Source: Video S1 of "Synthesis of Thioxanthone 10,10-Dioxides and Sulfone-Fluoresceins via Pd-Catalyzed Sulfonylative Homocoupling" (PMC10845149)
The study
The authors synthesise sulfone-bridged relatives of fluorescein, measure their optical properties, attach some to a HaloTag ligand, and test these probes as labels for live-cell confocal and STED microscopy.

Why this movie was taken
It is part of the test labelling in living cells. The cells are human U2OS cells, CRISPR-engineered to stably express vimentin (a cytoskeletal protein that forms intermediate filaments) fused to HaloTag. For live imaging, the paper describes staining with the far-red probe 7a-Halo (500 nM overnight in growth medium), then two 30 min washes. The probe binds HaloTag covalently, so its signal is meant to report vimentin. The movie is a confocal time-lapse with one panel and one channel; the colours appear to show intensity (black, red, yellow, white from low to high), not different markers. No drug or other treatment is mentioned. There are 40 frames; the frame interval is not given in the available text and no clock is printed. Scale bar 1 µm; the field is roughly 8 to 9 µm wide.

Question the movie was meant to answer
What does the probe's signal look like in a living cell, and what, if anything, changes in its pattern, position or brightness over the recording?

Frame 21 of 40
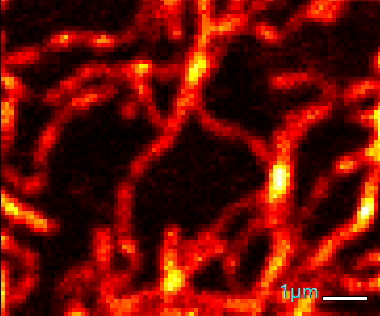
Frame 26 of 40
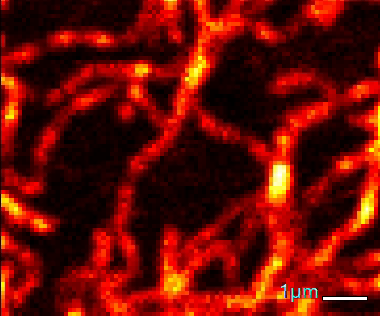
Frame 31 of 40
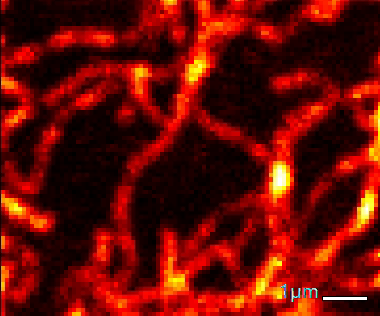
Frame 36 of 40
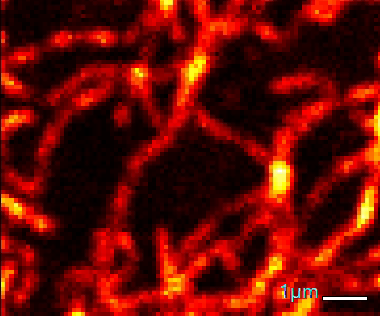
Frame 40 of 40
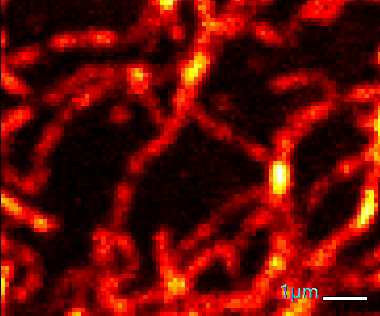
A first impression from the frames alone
Long vimentin strand is loaded into an elbow, then recoils in one frame step to its starting course. Seen: the lower limb is displaced about 0.2 µm toward the opening over frames 31-33 and kinks sharply at 33. It straightens by about 0.3 µm between 33 and 34, then stays near its frame 1 path, leaving a dim gap to the hook. Nearby crossings do not jump, so this is not stage drift. Inference: slow displacement followed by a one-step return to the original shape suggests stored elastic strain and sudden loss of a contact (a slipping crosslink, a motor detaching or a passing organelle). Renewed contact with the hook at 37-39 suggests a weak, reversible contact. The background predicts only a labelling pattern, not load and release.

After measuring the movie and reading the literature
Vimentin strand kinks briefly, then snaps back
Once in a single 40-frame movie of one living human cell, a vimentin strand bowed sideways by about 0.15 µm for two frames and jumped back by about 0.24 µm by the next frame, and the movie cannot show what caused it.

Vimentin filaments in living cells jitter within a small space set by their attachments and are now and then moved further. Does one strand here show slow loading followed by sudden release? The tests that would settle cause (other labels, perturbation, z-stacks, faster imaging, a second movie) cannot be run, and there is one event, on one strand, in one cell.

The movement itself is real. The lower limb stays within about 0.1 µm of its average course for 31 frames, with an SD of 43 nm. At frames 32 and 33 it lies 76 and 140 nm toward the opening, with kinks of 36 and then 49 degrees against an earlier range of -6 to 25. Between frames 33 and 34 it crosses back by 237 nm, about six times its ordinary step SD. Two other measures give 251 nm and 226-256 nm. The elbow above and the column beside it hardly move, and the field does not drift. Among 32 automatically chosen segments elsewhere, none made a one-frame step of 150 nm; the largest was 116 nm.

The story around it is weaker. There is no slow build-up: the limb is flat over frames 27-31 and moves out in two steps. It does not return to its first course and stay; it overshoots, then is back at its average position by 36-37. With 0.4 s per frame, the bend lasts about 0.8 s if frames are contiguous.

The cause is untested. The hook tip moves out with the limb at frame 32, and the join between them is at its dimmest in frame 34, as a weak contact giving way would predict. Against this, another measure shows no dimming, limb and hook are otherwise uncorrelated, and the join at 35 is ordinary. A haze at frame 34 near a strand 2 µm away first looked like a passing object, but similar brightenings are common: 36 of 261 dark tiles reach the same level in some frame. A loosened end could also swing this far thermally, given the reported persistence length of 2.3 µm (inference). Elbow brightening at frame 33 suggests some tilt or overlap.

The source paper uses the movie only as a labelling test. The nearest study I opened, PMC12127793, tracked vimentin in U2OS cells at 2 s or slower and found 42-47 nm confinement, modelled with transient directional jumps. What is left as new is one visible kink and fast return at 0.4 s sampling. Stored strain and a slipping contact remain a guess.

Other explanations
(1) Elastic loading and sudden contact release (the first reader's). For: one-frame return, sharp kink, dim join at frame 34. Against: no slow loading; the return passes the position held at 27-31, which overdamped passive relaxation to an unchanged rest shape would not do (inference); gap measures disagree. About 15%.

(2) Unlabelled organelle or microtubule pushing the limb. For: limb and hook tip move together at 31->32. Against: nothing visible, no label, and the haze at frame 34 fails a look-elsewhere check (36 of 261 tiles reach z 5). About 25% (push version of the best explanation).

(3) Thermal swing of a temporarily freed end. For: with a reported apparent persistence length of 2.3 µm, a free 1 µm single-filament end would wander a few hundred nm (inference, worm-like chain). Against: limb SD is only 43 nm over the preceding 31 frames, so an attachment change is still needed; a bundle would be stiffer. About 25% (loosened-end version).

(4) Tilt through focus as main cause. For: elbow row brightness is about 1.5 times its median at frame 33, so some tilt or overlap is likely. Against: limb signal is not lost at 33-34 (1.21, 1.02 of median at y 206-216), and dimming alone does not move a line 240 nm. About 15%.

(5) Switch between two overlapping filaments, the hook arm rising to meet the strand. For: crossings are unresolved at about 300 nm width (Figure 1D). Against: in 32-33 the old path empties as the new one fills. About 15%.

(6) Stage drift, display or duplicate frames: excluded. The remaining 5% is other causes.

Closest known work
Nearest opened: PMC12127793 (long sections), MoNaLISA tracking of vimentin in living U2OS cells. Same: cell type, endogenous tagged vimentin, seconds time scale, jitter of similar size (r_c 42-47 nm), and a model of corralled motion interrupted by transient directional jumps; coupled motion with microtubules and actin was seen. Differs: 0.5 frames/s or 30 s intervals, and mean positions of segments that hardly deform (index change <10%); the passages read describe no kink and return within about a second. Left as new: one example of such a kink at 0.4 s sampling, without cause.

PMC12989643 (opened at mechanics passages only): review of vimentin as a dynamic network; passages returned describe no such event.
PMC12237251 (not opened; title and abstract opening): vimentin pulled by inducibly coupled motors.
PMC11697242 (not opened; title and abstract opening): microtubule bending by non-thermal forces.
Chang et al. 2009, J Cell Sci, on intermediate filaments during organelle transport, is cited in PMC12127793 but was not retrieved: a lead, not a test.

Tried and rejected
Drift and repeated frames: rejected.
First per-row trace jumped onto the left column near y 230 and below; replaced.
Hand-drawn paths over other strands contained tracking jumps at crossings (99th percentiles up to 959 nm); replaced by 32 automatic segments away from crossings with the limb as positive control.
Simultaneous haze near a strand 2 µm away: looked strong in a chosen window, rejected as evidence because 36 of 261 tiles reach z 5.
Limb-hook coupling over the movie: none (r 0.12).
Dim gap at 34-35: one measure for, one against, one for frame 34 only.
A second elbow at the left edge loop forms over 27-33 and its arms separate without recoil, so sharp bends are not unique.
Edge tracking of the diagonal strand at x 216-224 was unstable and not used.

